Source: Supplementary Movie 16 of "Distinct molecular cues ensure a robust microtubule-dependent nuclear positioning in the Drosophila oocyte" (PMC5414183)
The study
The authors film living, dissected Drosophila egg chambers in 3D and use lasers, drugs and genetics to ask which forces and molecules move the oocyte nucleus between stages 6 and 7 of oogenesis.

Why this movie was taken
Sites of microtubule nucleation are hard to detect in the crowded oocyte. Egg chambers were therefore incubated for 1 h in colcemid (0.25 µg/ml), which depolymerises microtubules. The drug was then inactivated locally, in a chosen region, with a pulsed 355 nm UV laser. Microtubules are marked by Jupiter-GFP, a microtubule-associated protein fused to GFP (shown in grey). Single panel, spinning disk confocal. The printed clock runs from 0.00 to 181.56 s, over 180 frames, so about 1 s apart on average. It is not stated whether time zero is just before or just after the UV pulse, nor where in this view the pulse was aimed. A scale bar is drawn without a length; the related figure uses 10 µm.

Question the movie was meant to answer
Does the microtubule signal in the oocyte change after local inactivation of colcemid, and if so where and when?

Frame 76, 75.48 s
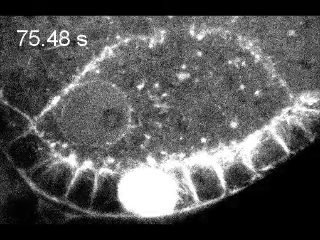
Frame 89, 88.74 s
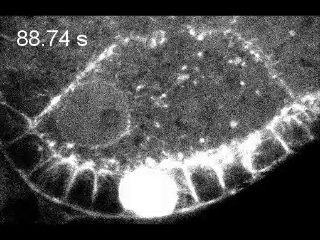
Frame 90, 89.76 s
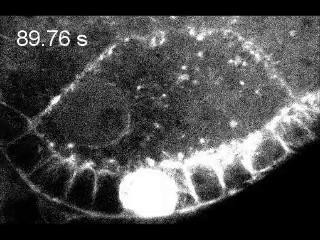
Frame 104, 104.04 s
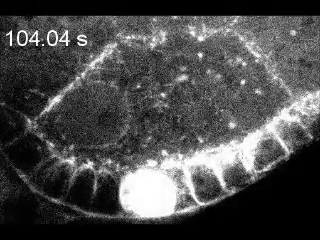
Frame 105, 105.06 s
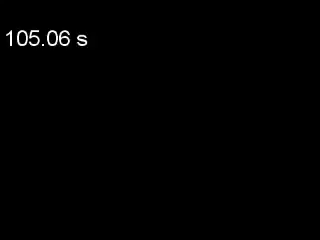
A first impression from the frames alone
One envelope locus sprouts microtubules repeatedly, before and after the second presumed pulse. Seen: short Jupiter-GFP spurs stand off the lower interior-facing envelope at about 67-77 s. At nearly the same place relative to the nucleus, a spur appears from about 136 s, looks like a tiny loop at 145 s and a fork at 149-153 s. Brightening or small spurs are again close by at 174-181 s. The notes describe these as separate episodes and stress turnover. Known: non-centrosomal envelope nucleation should be distributed, whereas centrosomes lie near this nucleus and a focal organiser would be re-used. Inference: the envelope may carry a discrete, lasting nucleation or capture spot, such as a docked centrosome cluster or a patch of minus-end anchors, in addition to the broad rim. A fork at such a spot fits two microtubules sharing one origin, but crossing filaments would look the same.

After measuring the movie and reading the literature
Microtubules sprout twice near one nuclear spot
In one fly egg cell recovering from a microtubule-dissolving drug, two of the three reported sprouting episodes started at nearly the same point on the nucleus, which resembles the reusable filament-growing spots already described in these cells but could be coincidence or filaments landing there.

Two tests that the claim needs could not be made from this movie: which way the microtubules grow, and whether the spot holds a centrosome. The test that could be made, recurrence at one angle, was borderline.

The oocyte's microtubules were dissolved with colcemid and allowed to regrow by UV inactivation. The first reader proposed that one spot on the nuclear envelope sprouts in three episodes. Two of the three share an angle, in one nucleus. After tracing the rim, a spur stands at 20 degrees below screen right around frame 73 and another at 18 degrees around frame 142. The first grows from about 3 to 8-10 pixels and has shortened before the second bleach step; the site stays short until about frame 134, when a hooked, then forked structure appears. The third lies 8-12 degrees, about 1 micrometre, away. The interval is quieter but not silent.

Several measurements go against a single locus. Of 17 spur-like maxima after frame 45, 5 fall at 10-35 degrees where 3.7 are expected. Profile correlation between the two episodes gives p = 0.055, and the first episode's profile correlates even better with the frames before any bleach step, so static structure contributes. Agreement within 2 degrees has a chance probability of 3%, or 6.5% if spurs favour the lower half, and the pair was picked after the fact. The nucleolus excludes large rotation only up to about frame 104. Neighbouring sites, captured filaments and crossing filaments therefore remain possible.

The EB1-GFP companion movie supports lasting discrete foci, though not bursts: foci hold fixed angles across frames 73-222 (r = 0.86-0.95; shift-null maximum 0.44). It then replays itself, so later frames were excluded.

Centrosomes can dock on the posterior envelope in Movie 13, but under colcemid Supplementary Figure 2M shows envelope asters without the centrosome marker.

The source paper already reports centrosome-independent envelope sites, enriched posteriorly, and Figure 5 uses this egg chamber. It does not describe re-use. In the same drug assay, cortical Patronin foci each produce about 11.5 microtubules per minute, so repeated use of a non-centrosomal focus is established in this cell. What remains new is a hint, from two events in one nucleus and one plane, that an envelope site may behave likewise. Volumes with EB1, Patronin and Asl would decide it.

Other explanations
1. Several neighbouring envelope sites, none shown to be re-used (about 30%). For: peaks at 8-10, 18-22 and 32 deg; 5 of 17 events against 3.7 expected; posterior bias in the paper. Against: the two strongest spurs agree to 2 deg.
2. Capture or crossing of cytoplasmic microtubules, including the fork (about 15%). For: long filaments meet the rim near 0 to -10 deg at frames 128-141; the authors say plus and minus ends may both be at the posterior envelope. Against: episode 1 looks like a stub joined to the rim that lengthens outward.
3. Docked centrosome cluster (about 10%). For: in Movie 13 a compact Asl spot sits on the posterior Mud-rich envelope in the sampled frames. Against: under colcemid, Supplementary Fig. 2M shows Asl-positive asters at the posterior cortex, separate from envelope asters, and in Movie 2 the centrosome is off the nucleus in the sampled frames. No marker here, so not excluded.
4. Focal shift, bleaching, drift or duplicated frames (under 5% for the spurs themselves). For: the nucleolus fades after bleach 2, so the section may differ between episodes, which weakens "same locus". Against: spur 1 had shortened before bleach 2, and fitted radius changes only 1-2 px.

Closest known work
Nearest: PMC4943857 (opened). Same drug, UV inactivation and oocyte: each cortical Patronin focus yields on average 11.5 new microtubules per minute (n = 15), and a single active focus is followed in successive frames. So repeatedly used non-centrosomal foci are established. Differs: cortex, not nuclear envelope; its nuclear-associated Patronin/gamma-tubulin foci are read as probable centrosomes.
PMC5414183 (source, opened): discrete Asl-negative envelope sites, posterior enrichment; re-use not stated.
PMC10814754 (opened in passages): review of envelope nucleation enriched posteriorly and centrosomes clustering posterior to the nucleus.
PMC5640514 (search abstract only): envelope nucleation in muscle nuclei.
Left as new: only a hint, from two events in one nucleus, that an envelope site can be re-used.

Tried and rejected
A first circle fit hit its bounds and was discarded; refitted with a per-angle rim. Movie 17 correlations of 0.98-0.99 were rejected because that movie replays itself; recomputed on frames 73-222. Rejected: bleach-zone geometry as the cause, since the zones cover the whole nucleus with no special minimum at the spur. Rejected: all three episodes at one locus. Not used as evidence of re-use: the correlation of frames 61-85 with frames 1-29 (r = 0.82), shared with a weak static feature at 34 deg; and that of 131-147 with the interval 111-130 (r = 0.68, p = 0.018), which counts against fully separate bursts. Not run, all 40 calls being used: EB1 comet direction in Movie 17, and burst analysis of its foci.

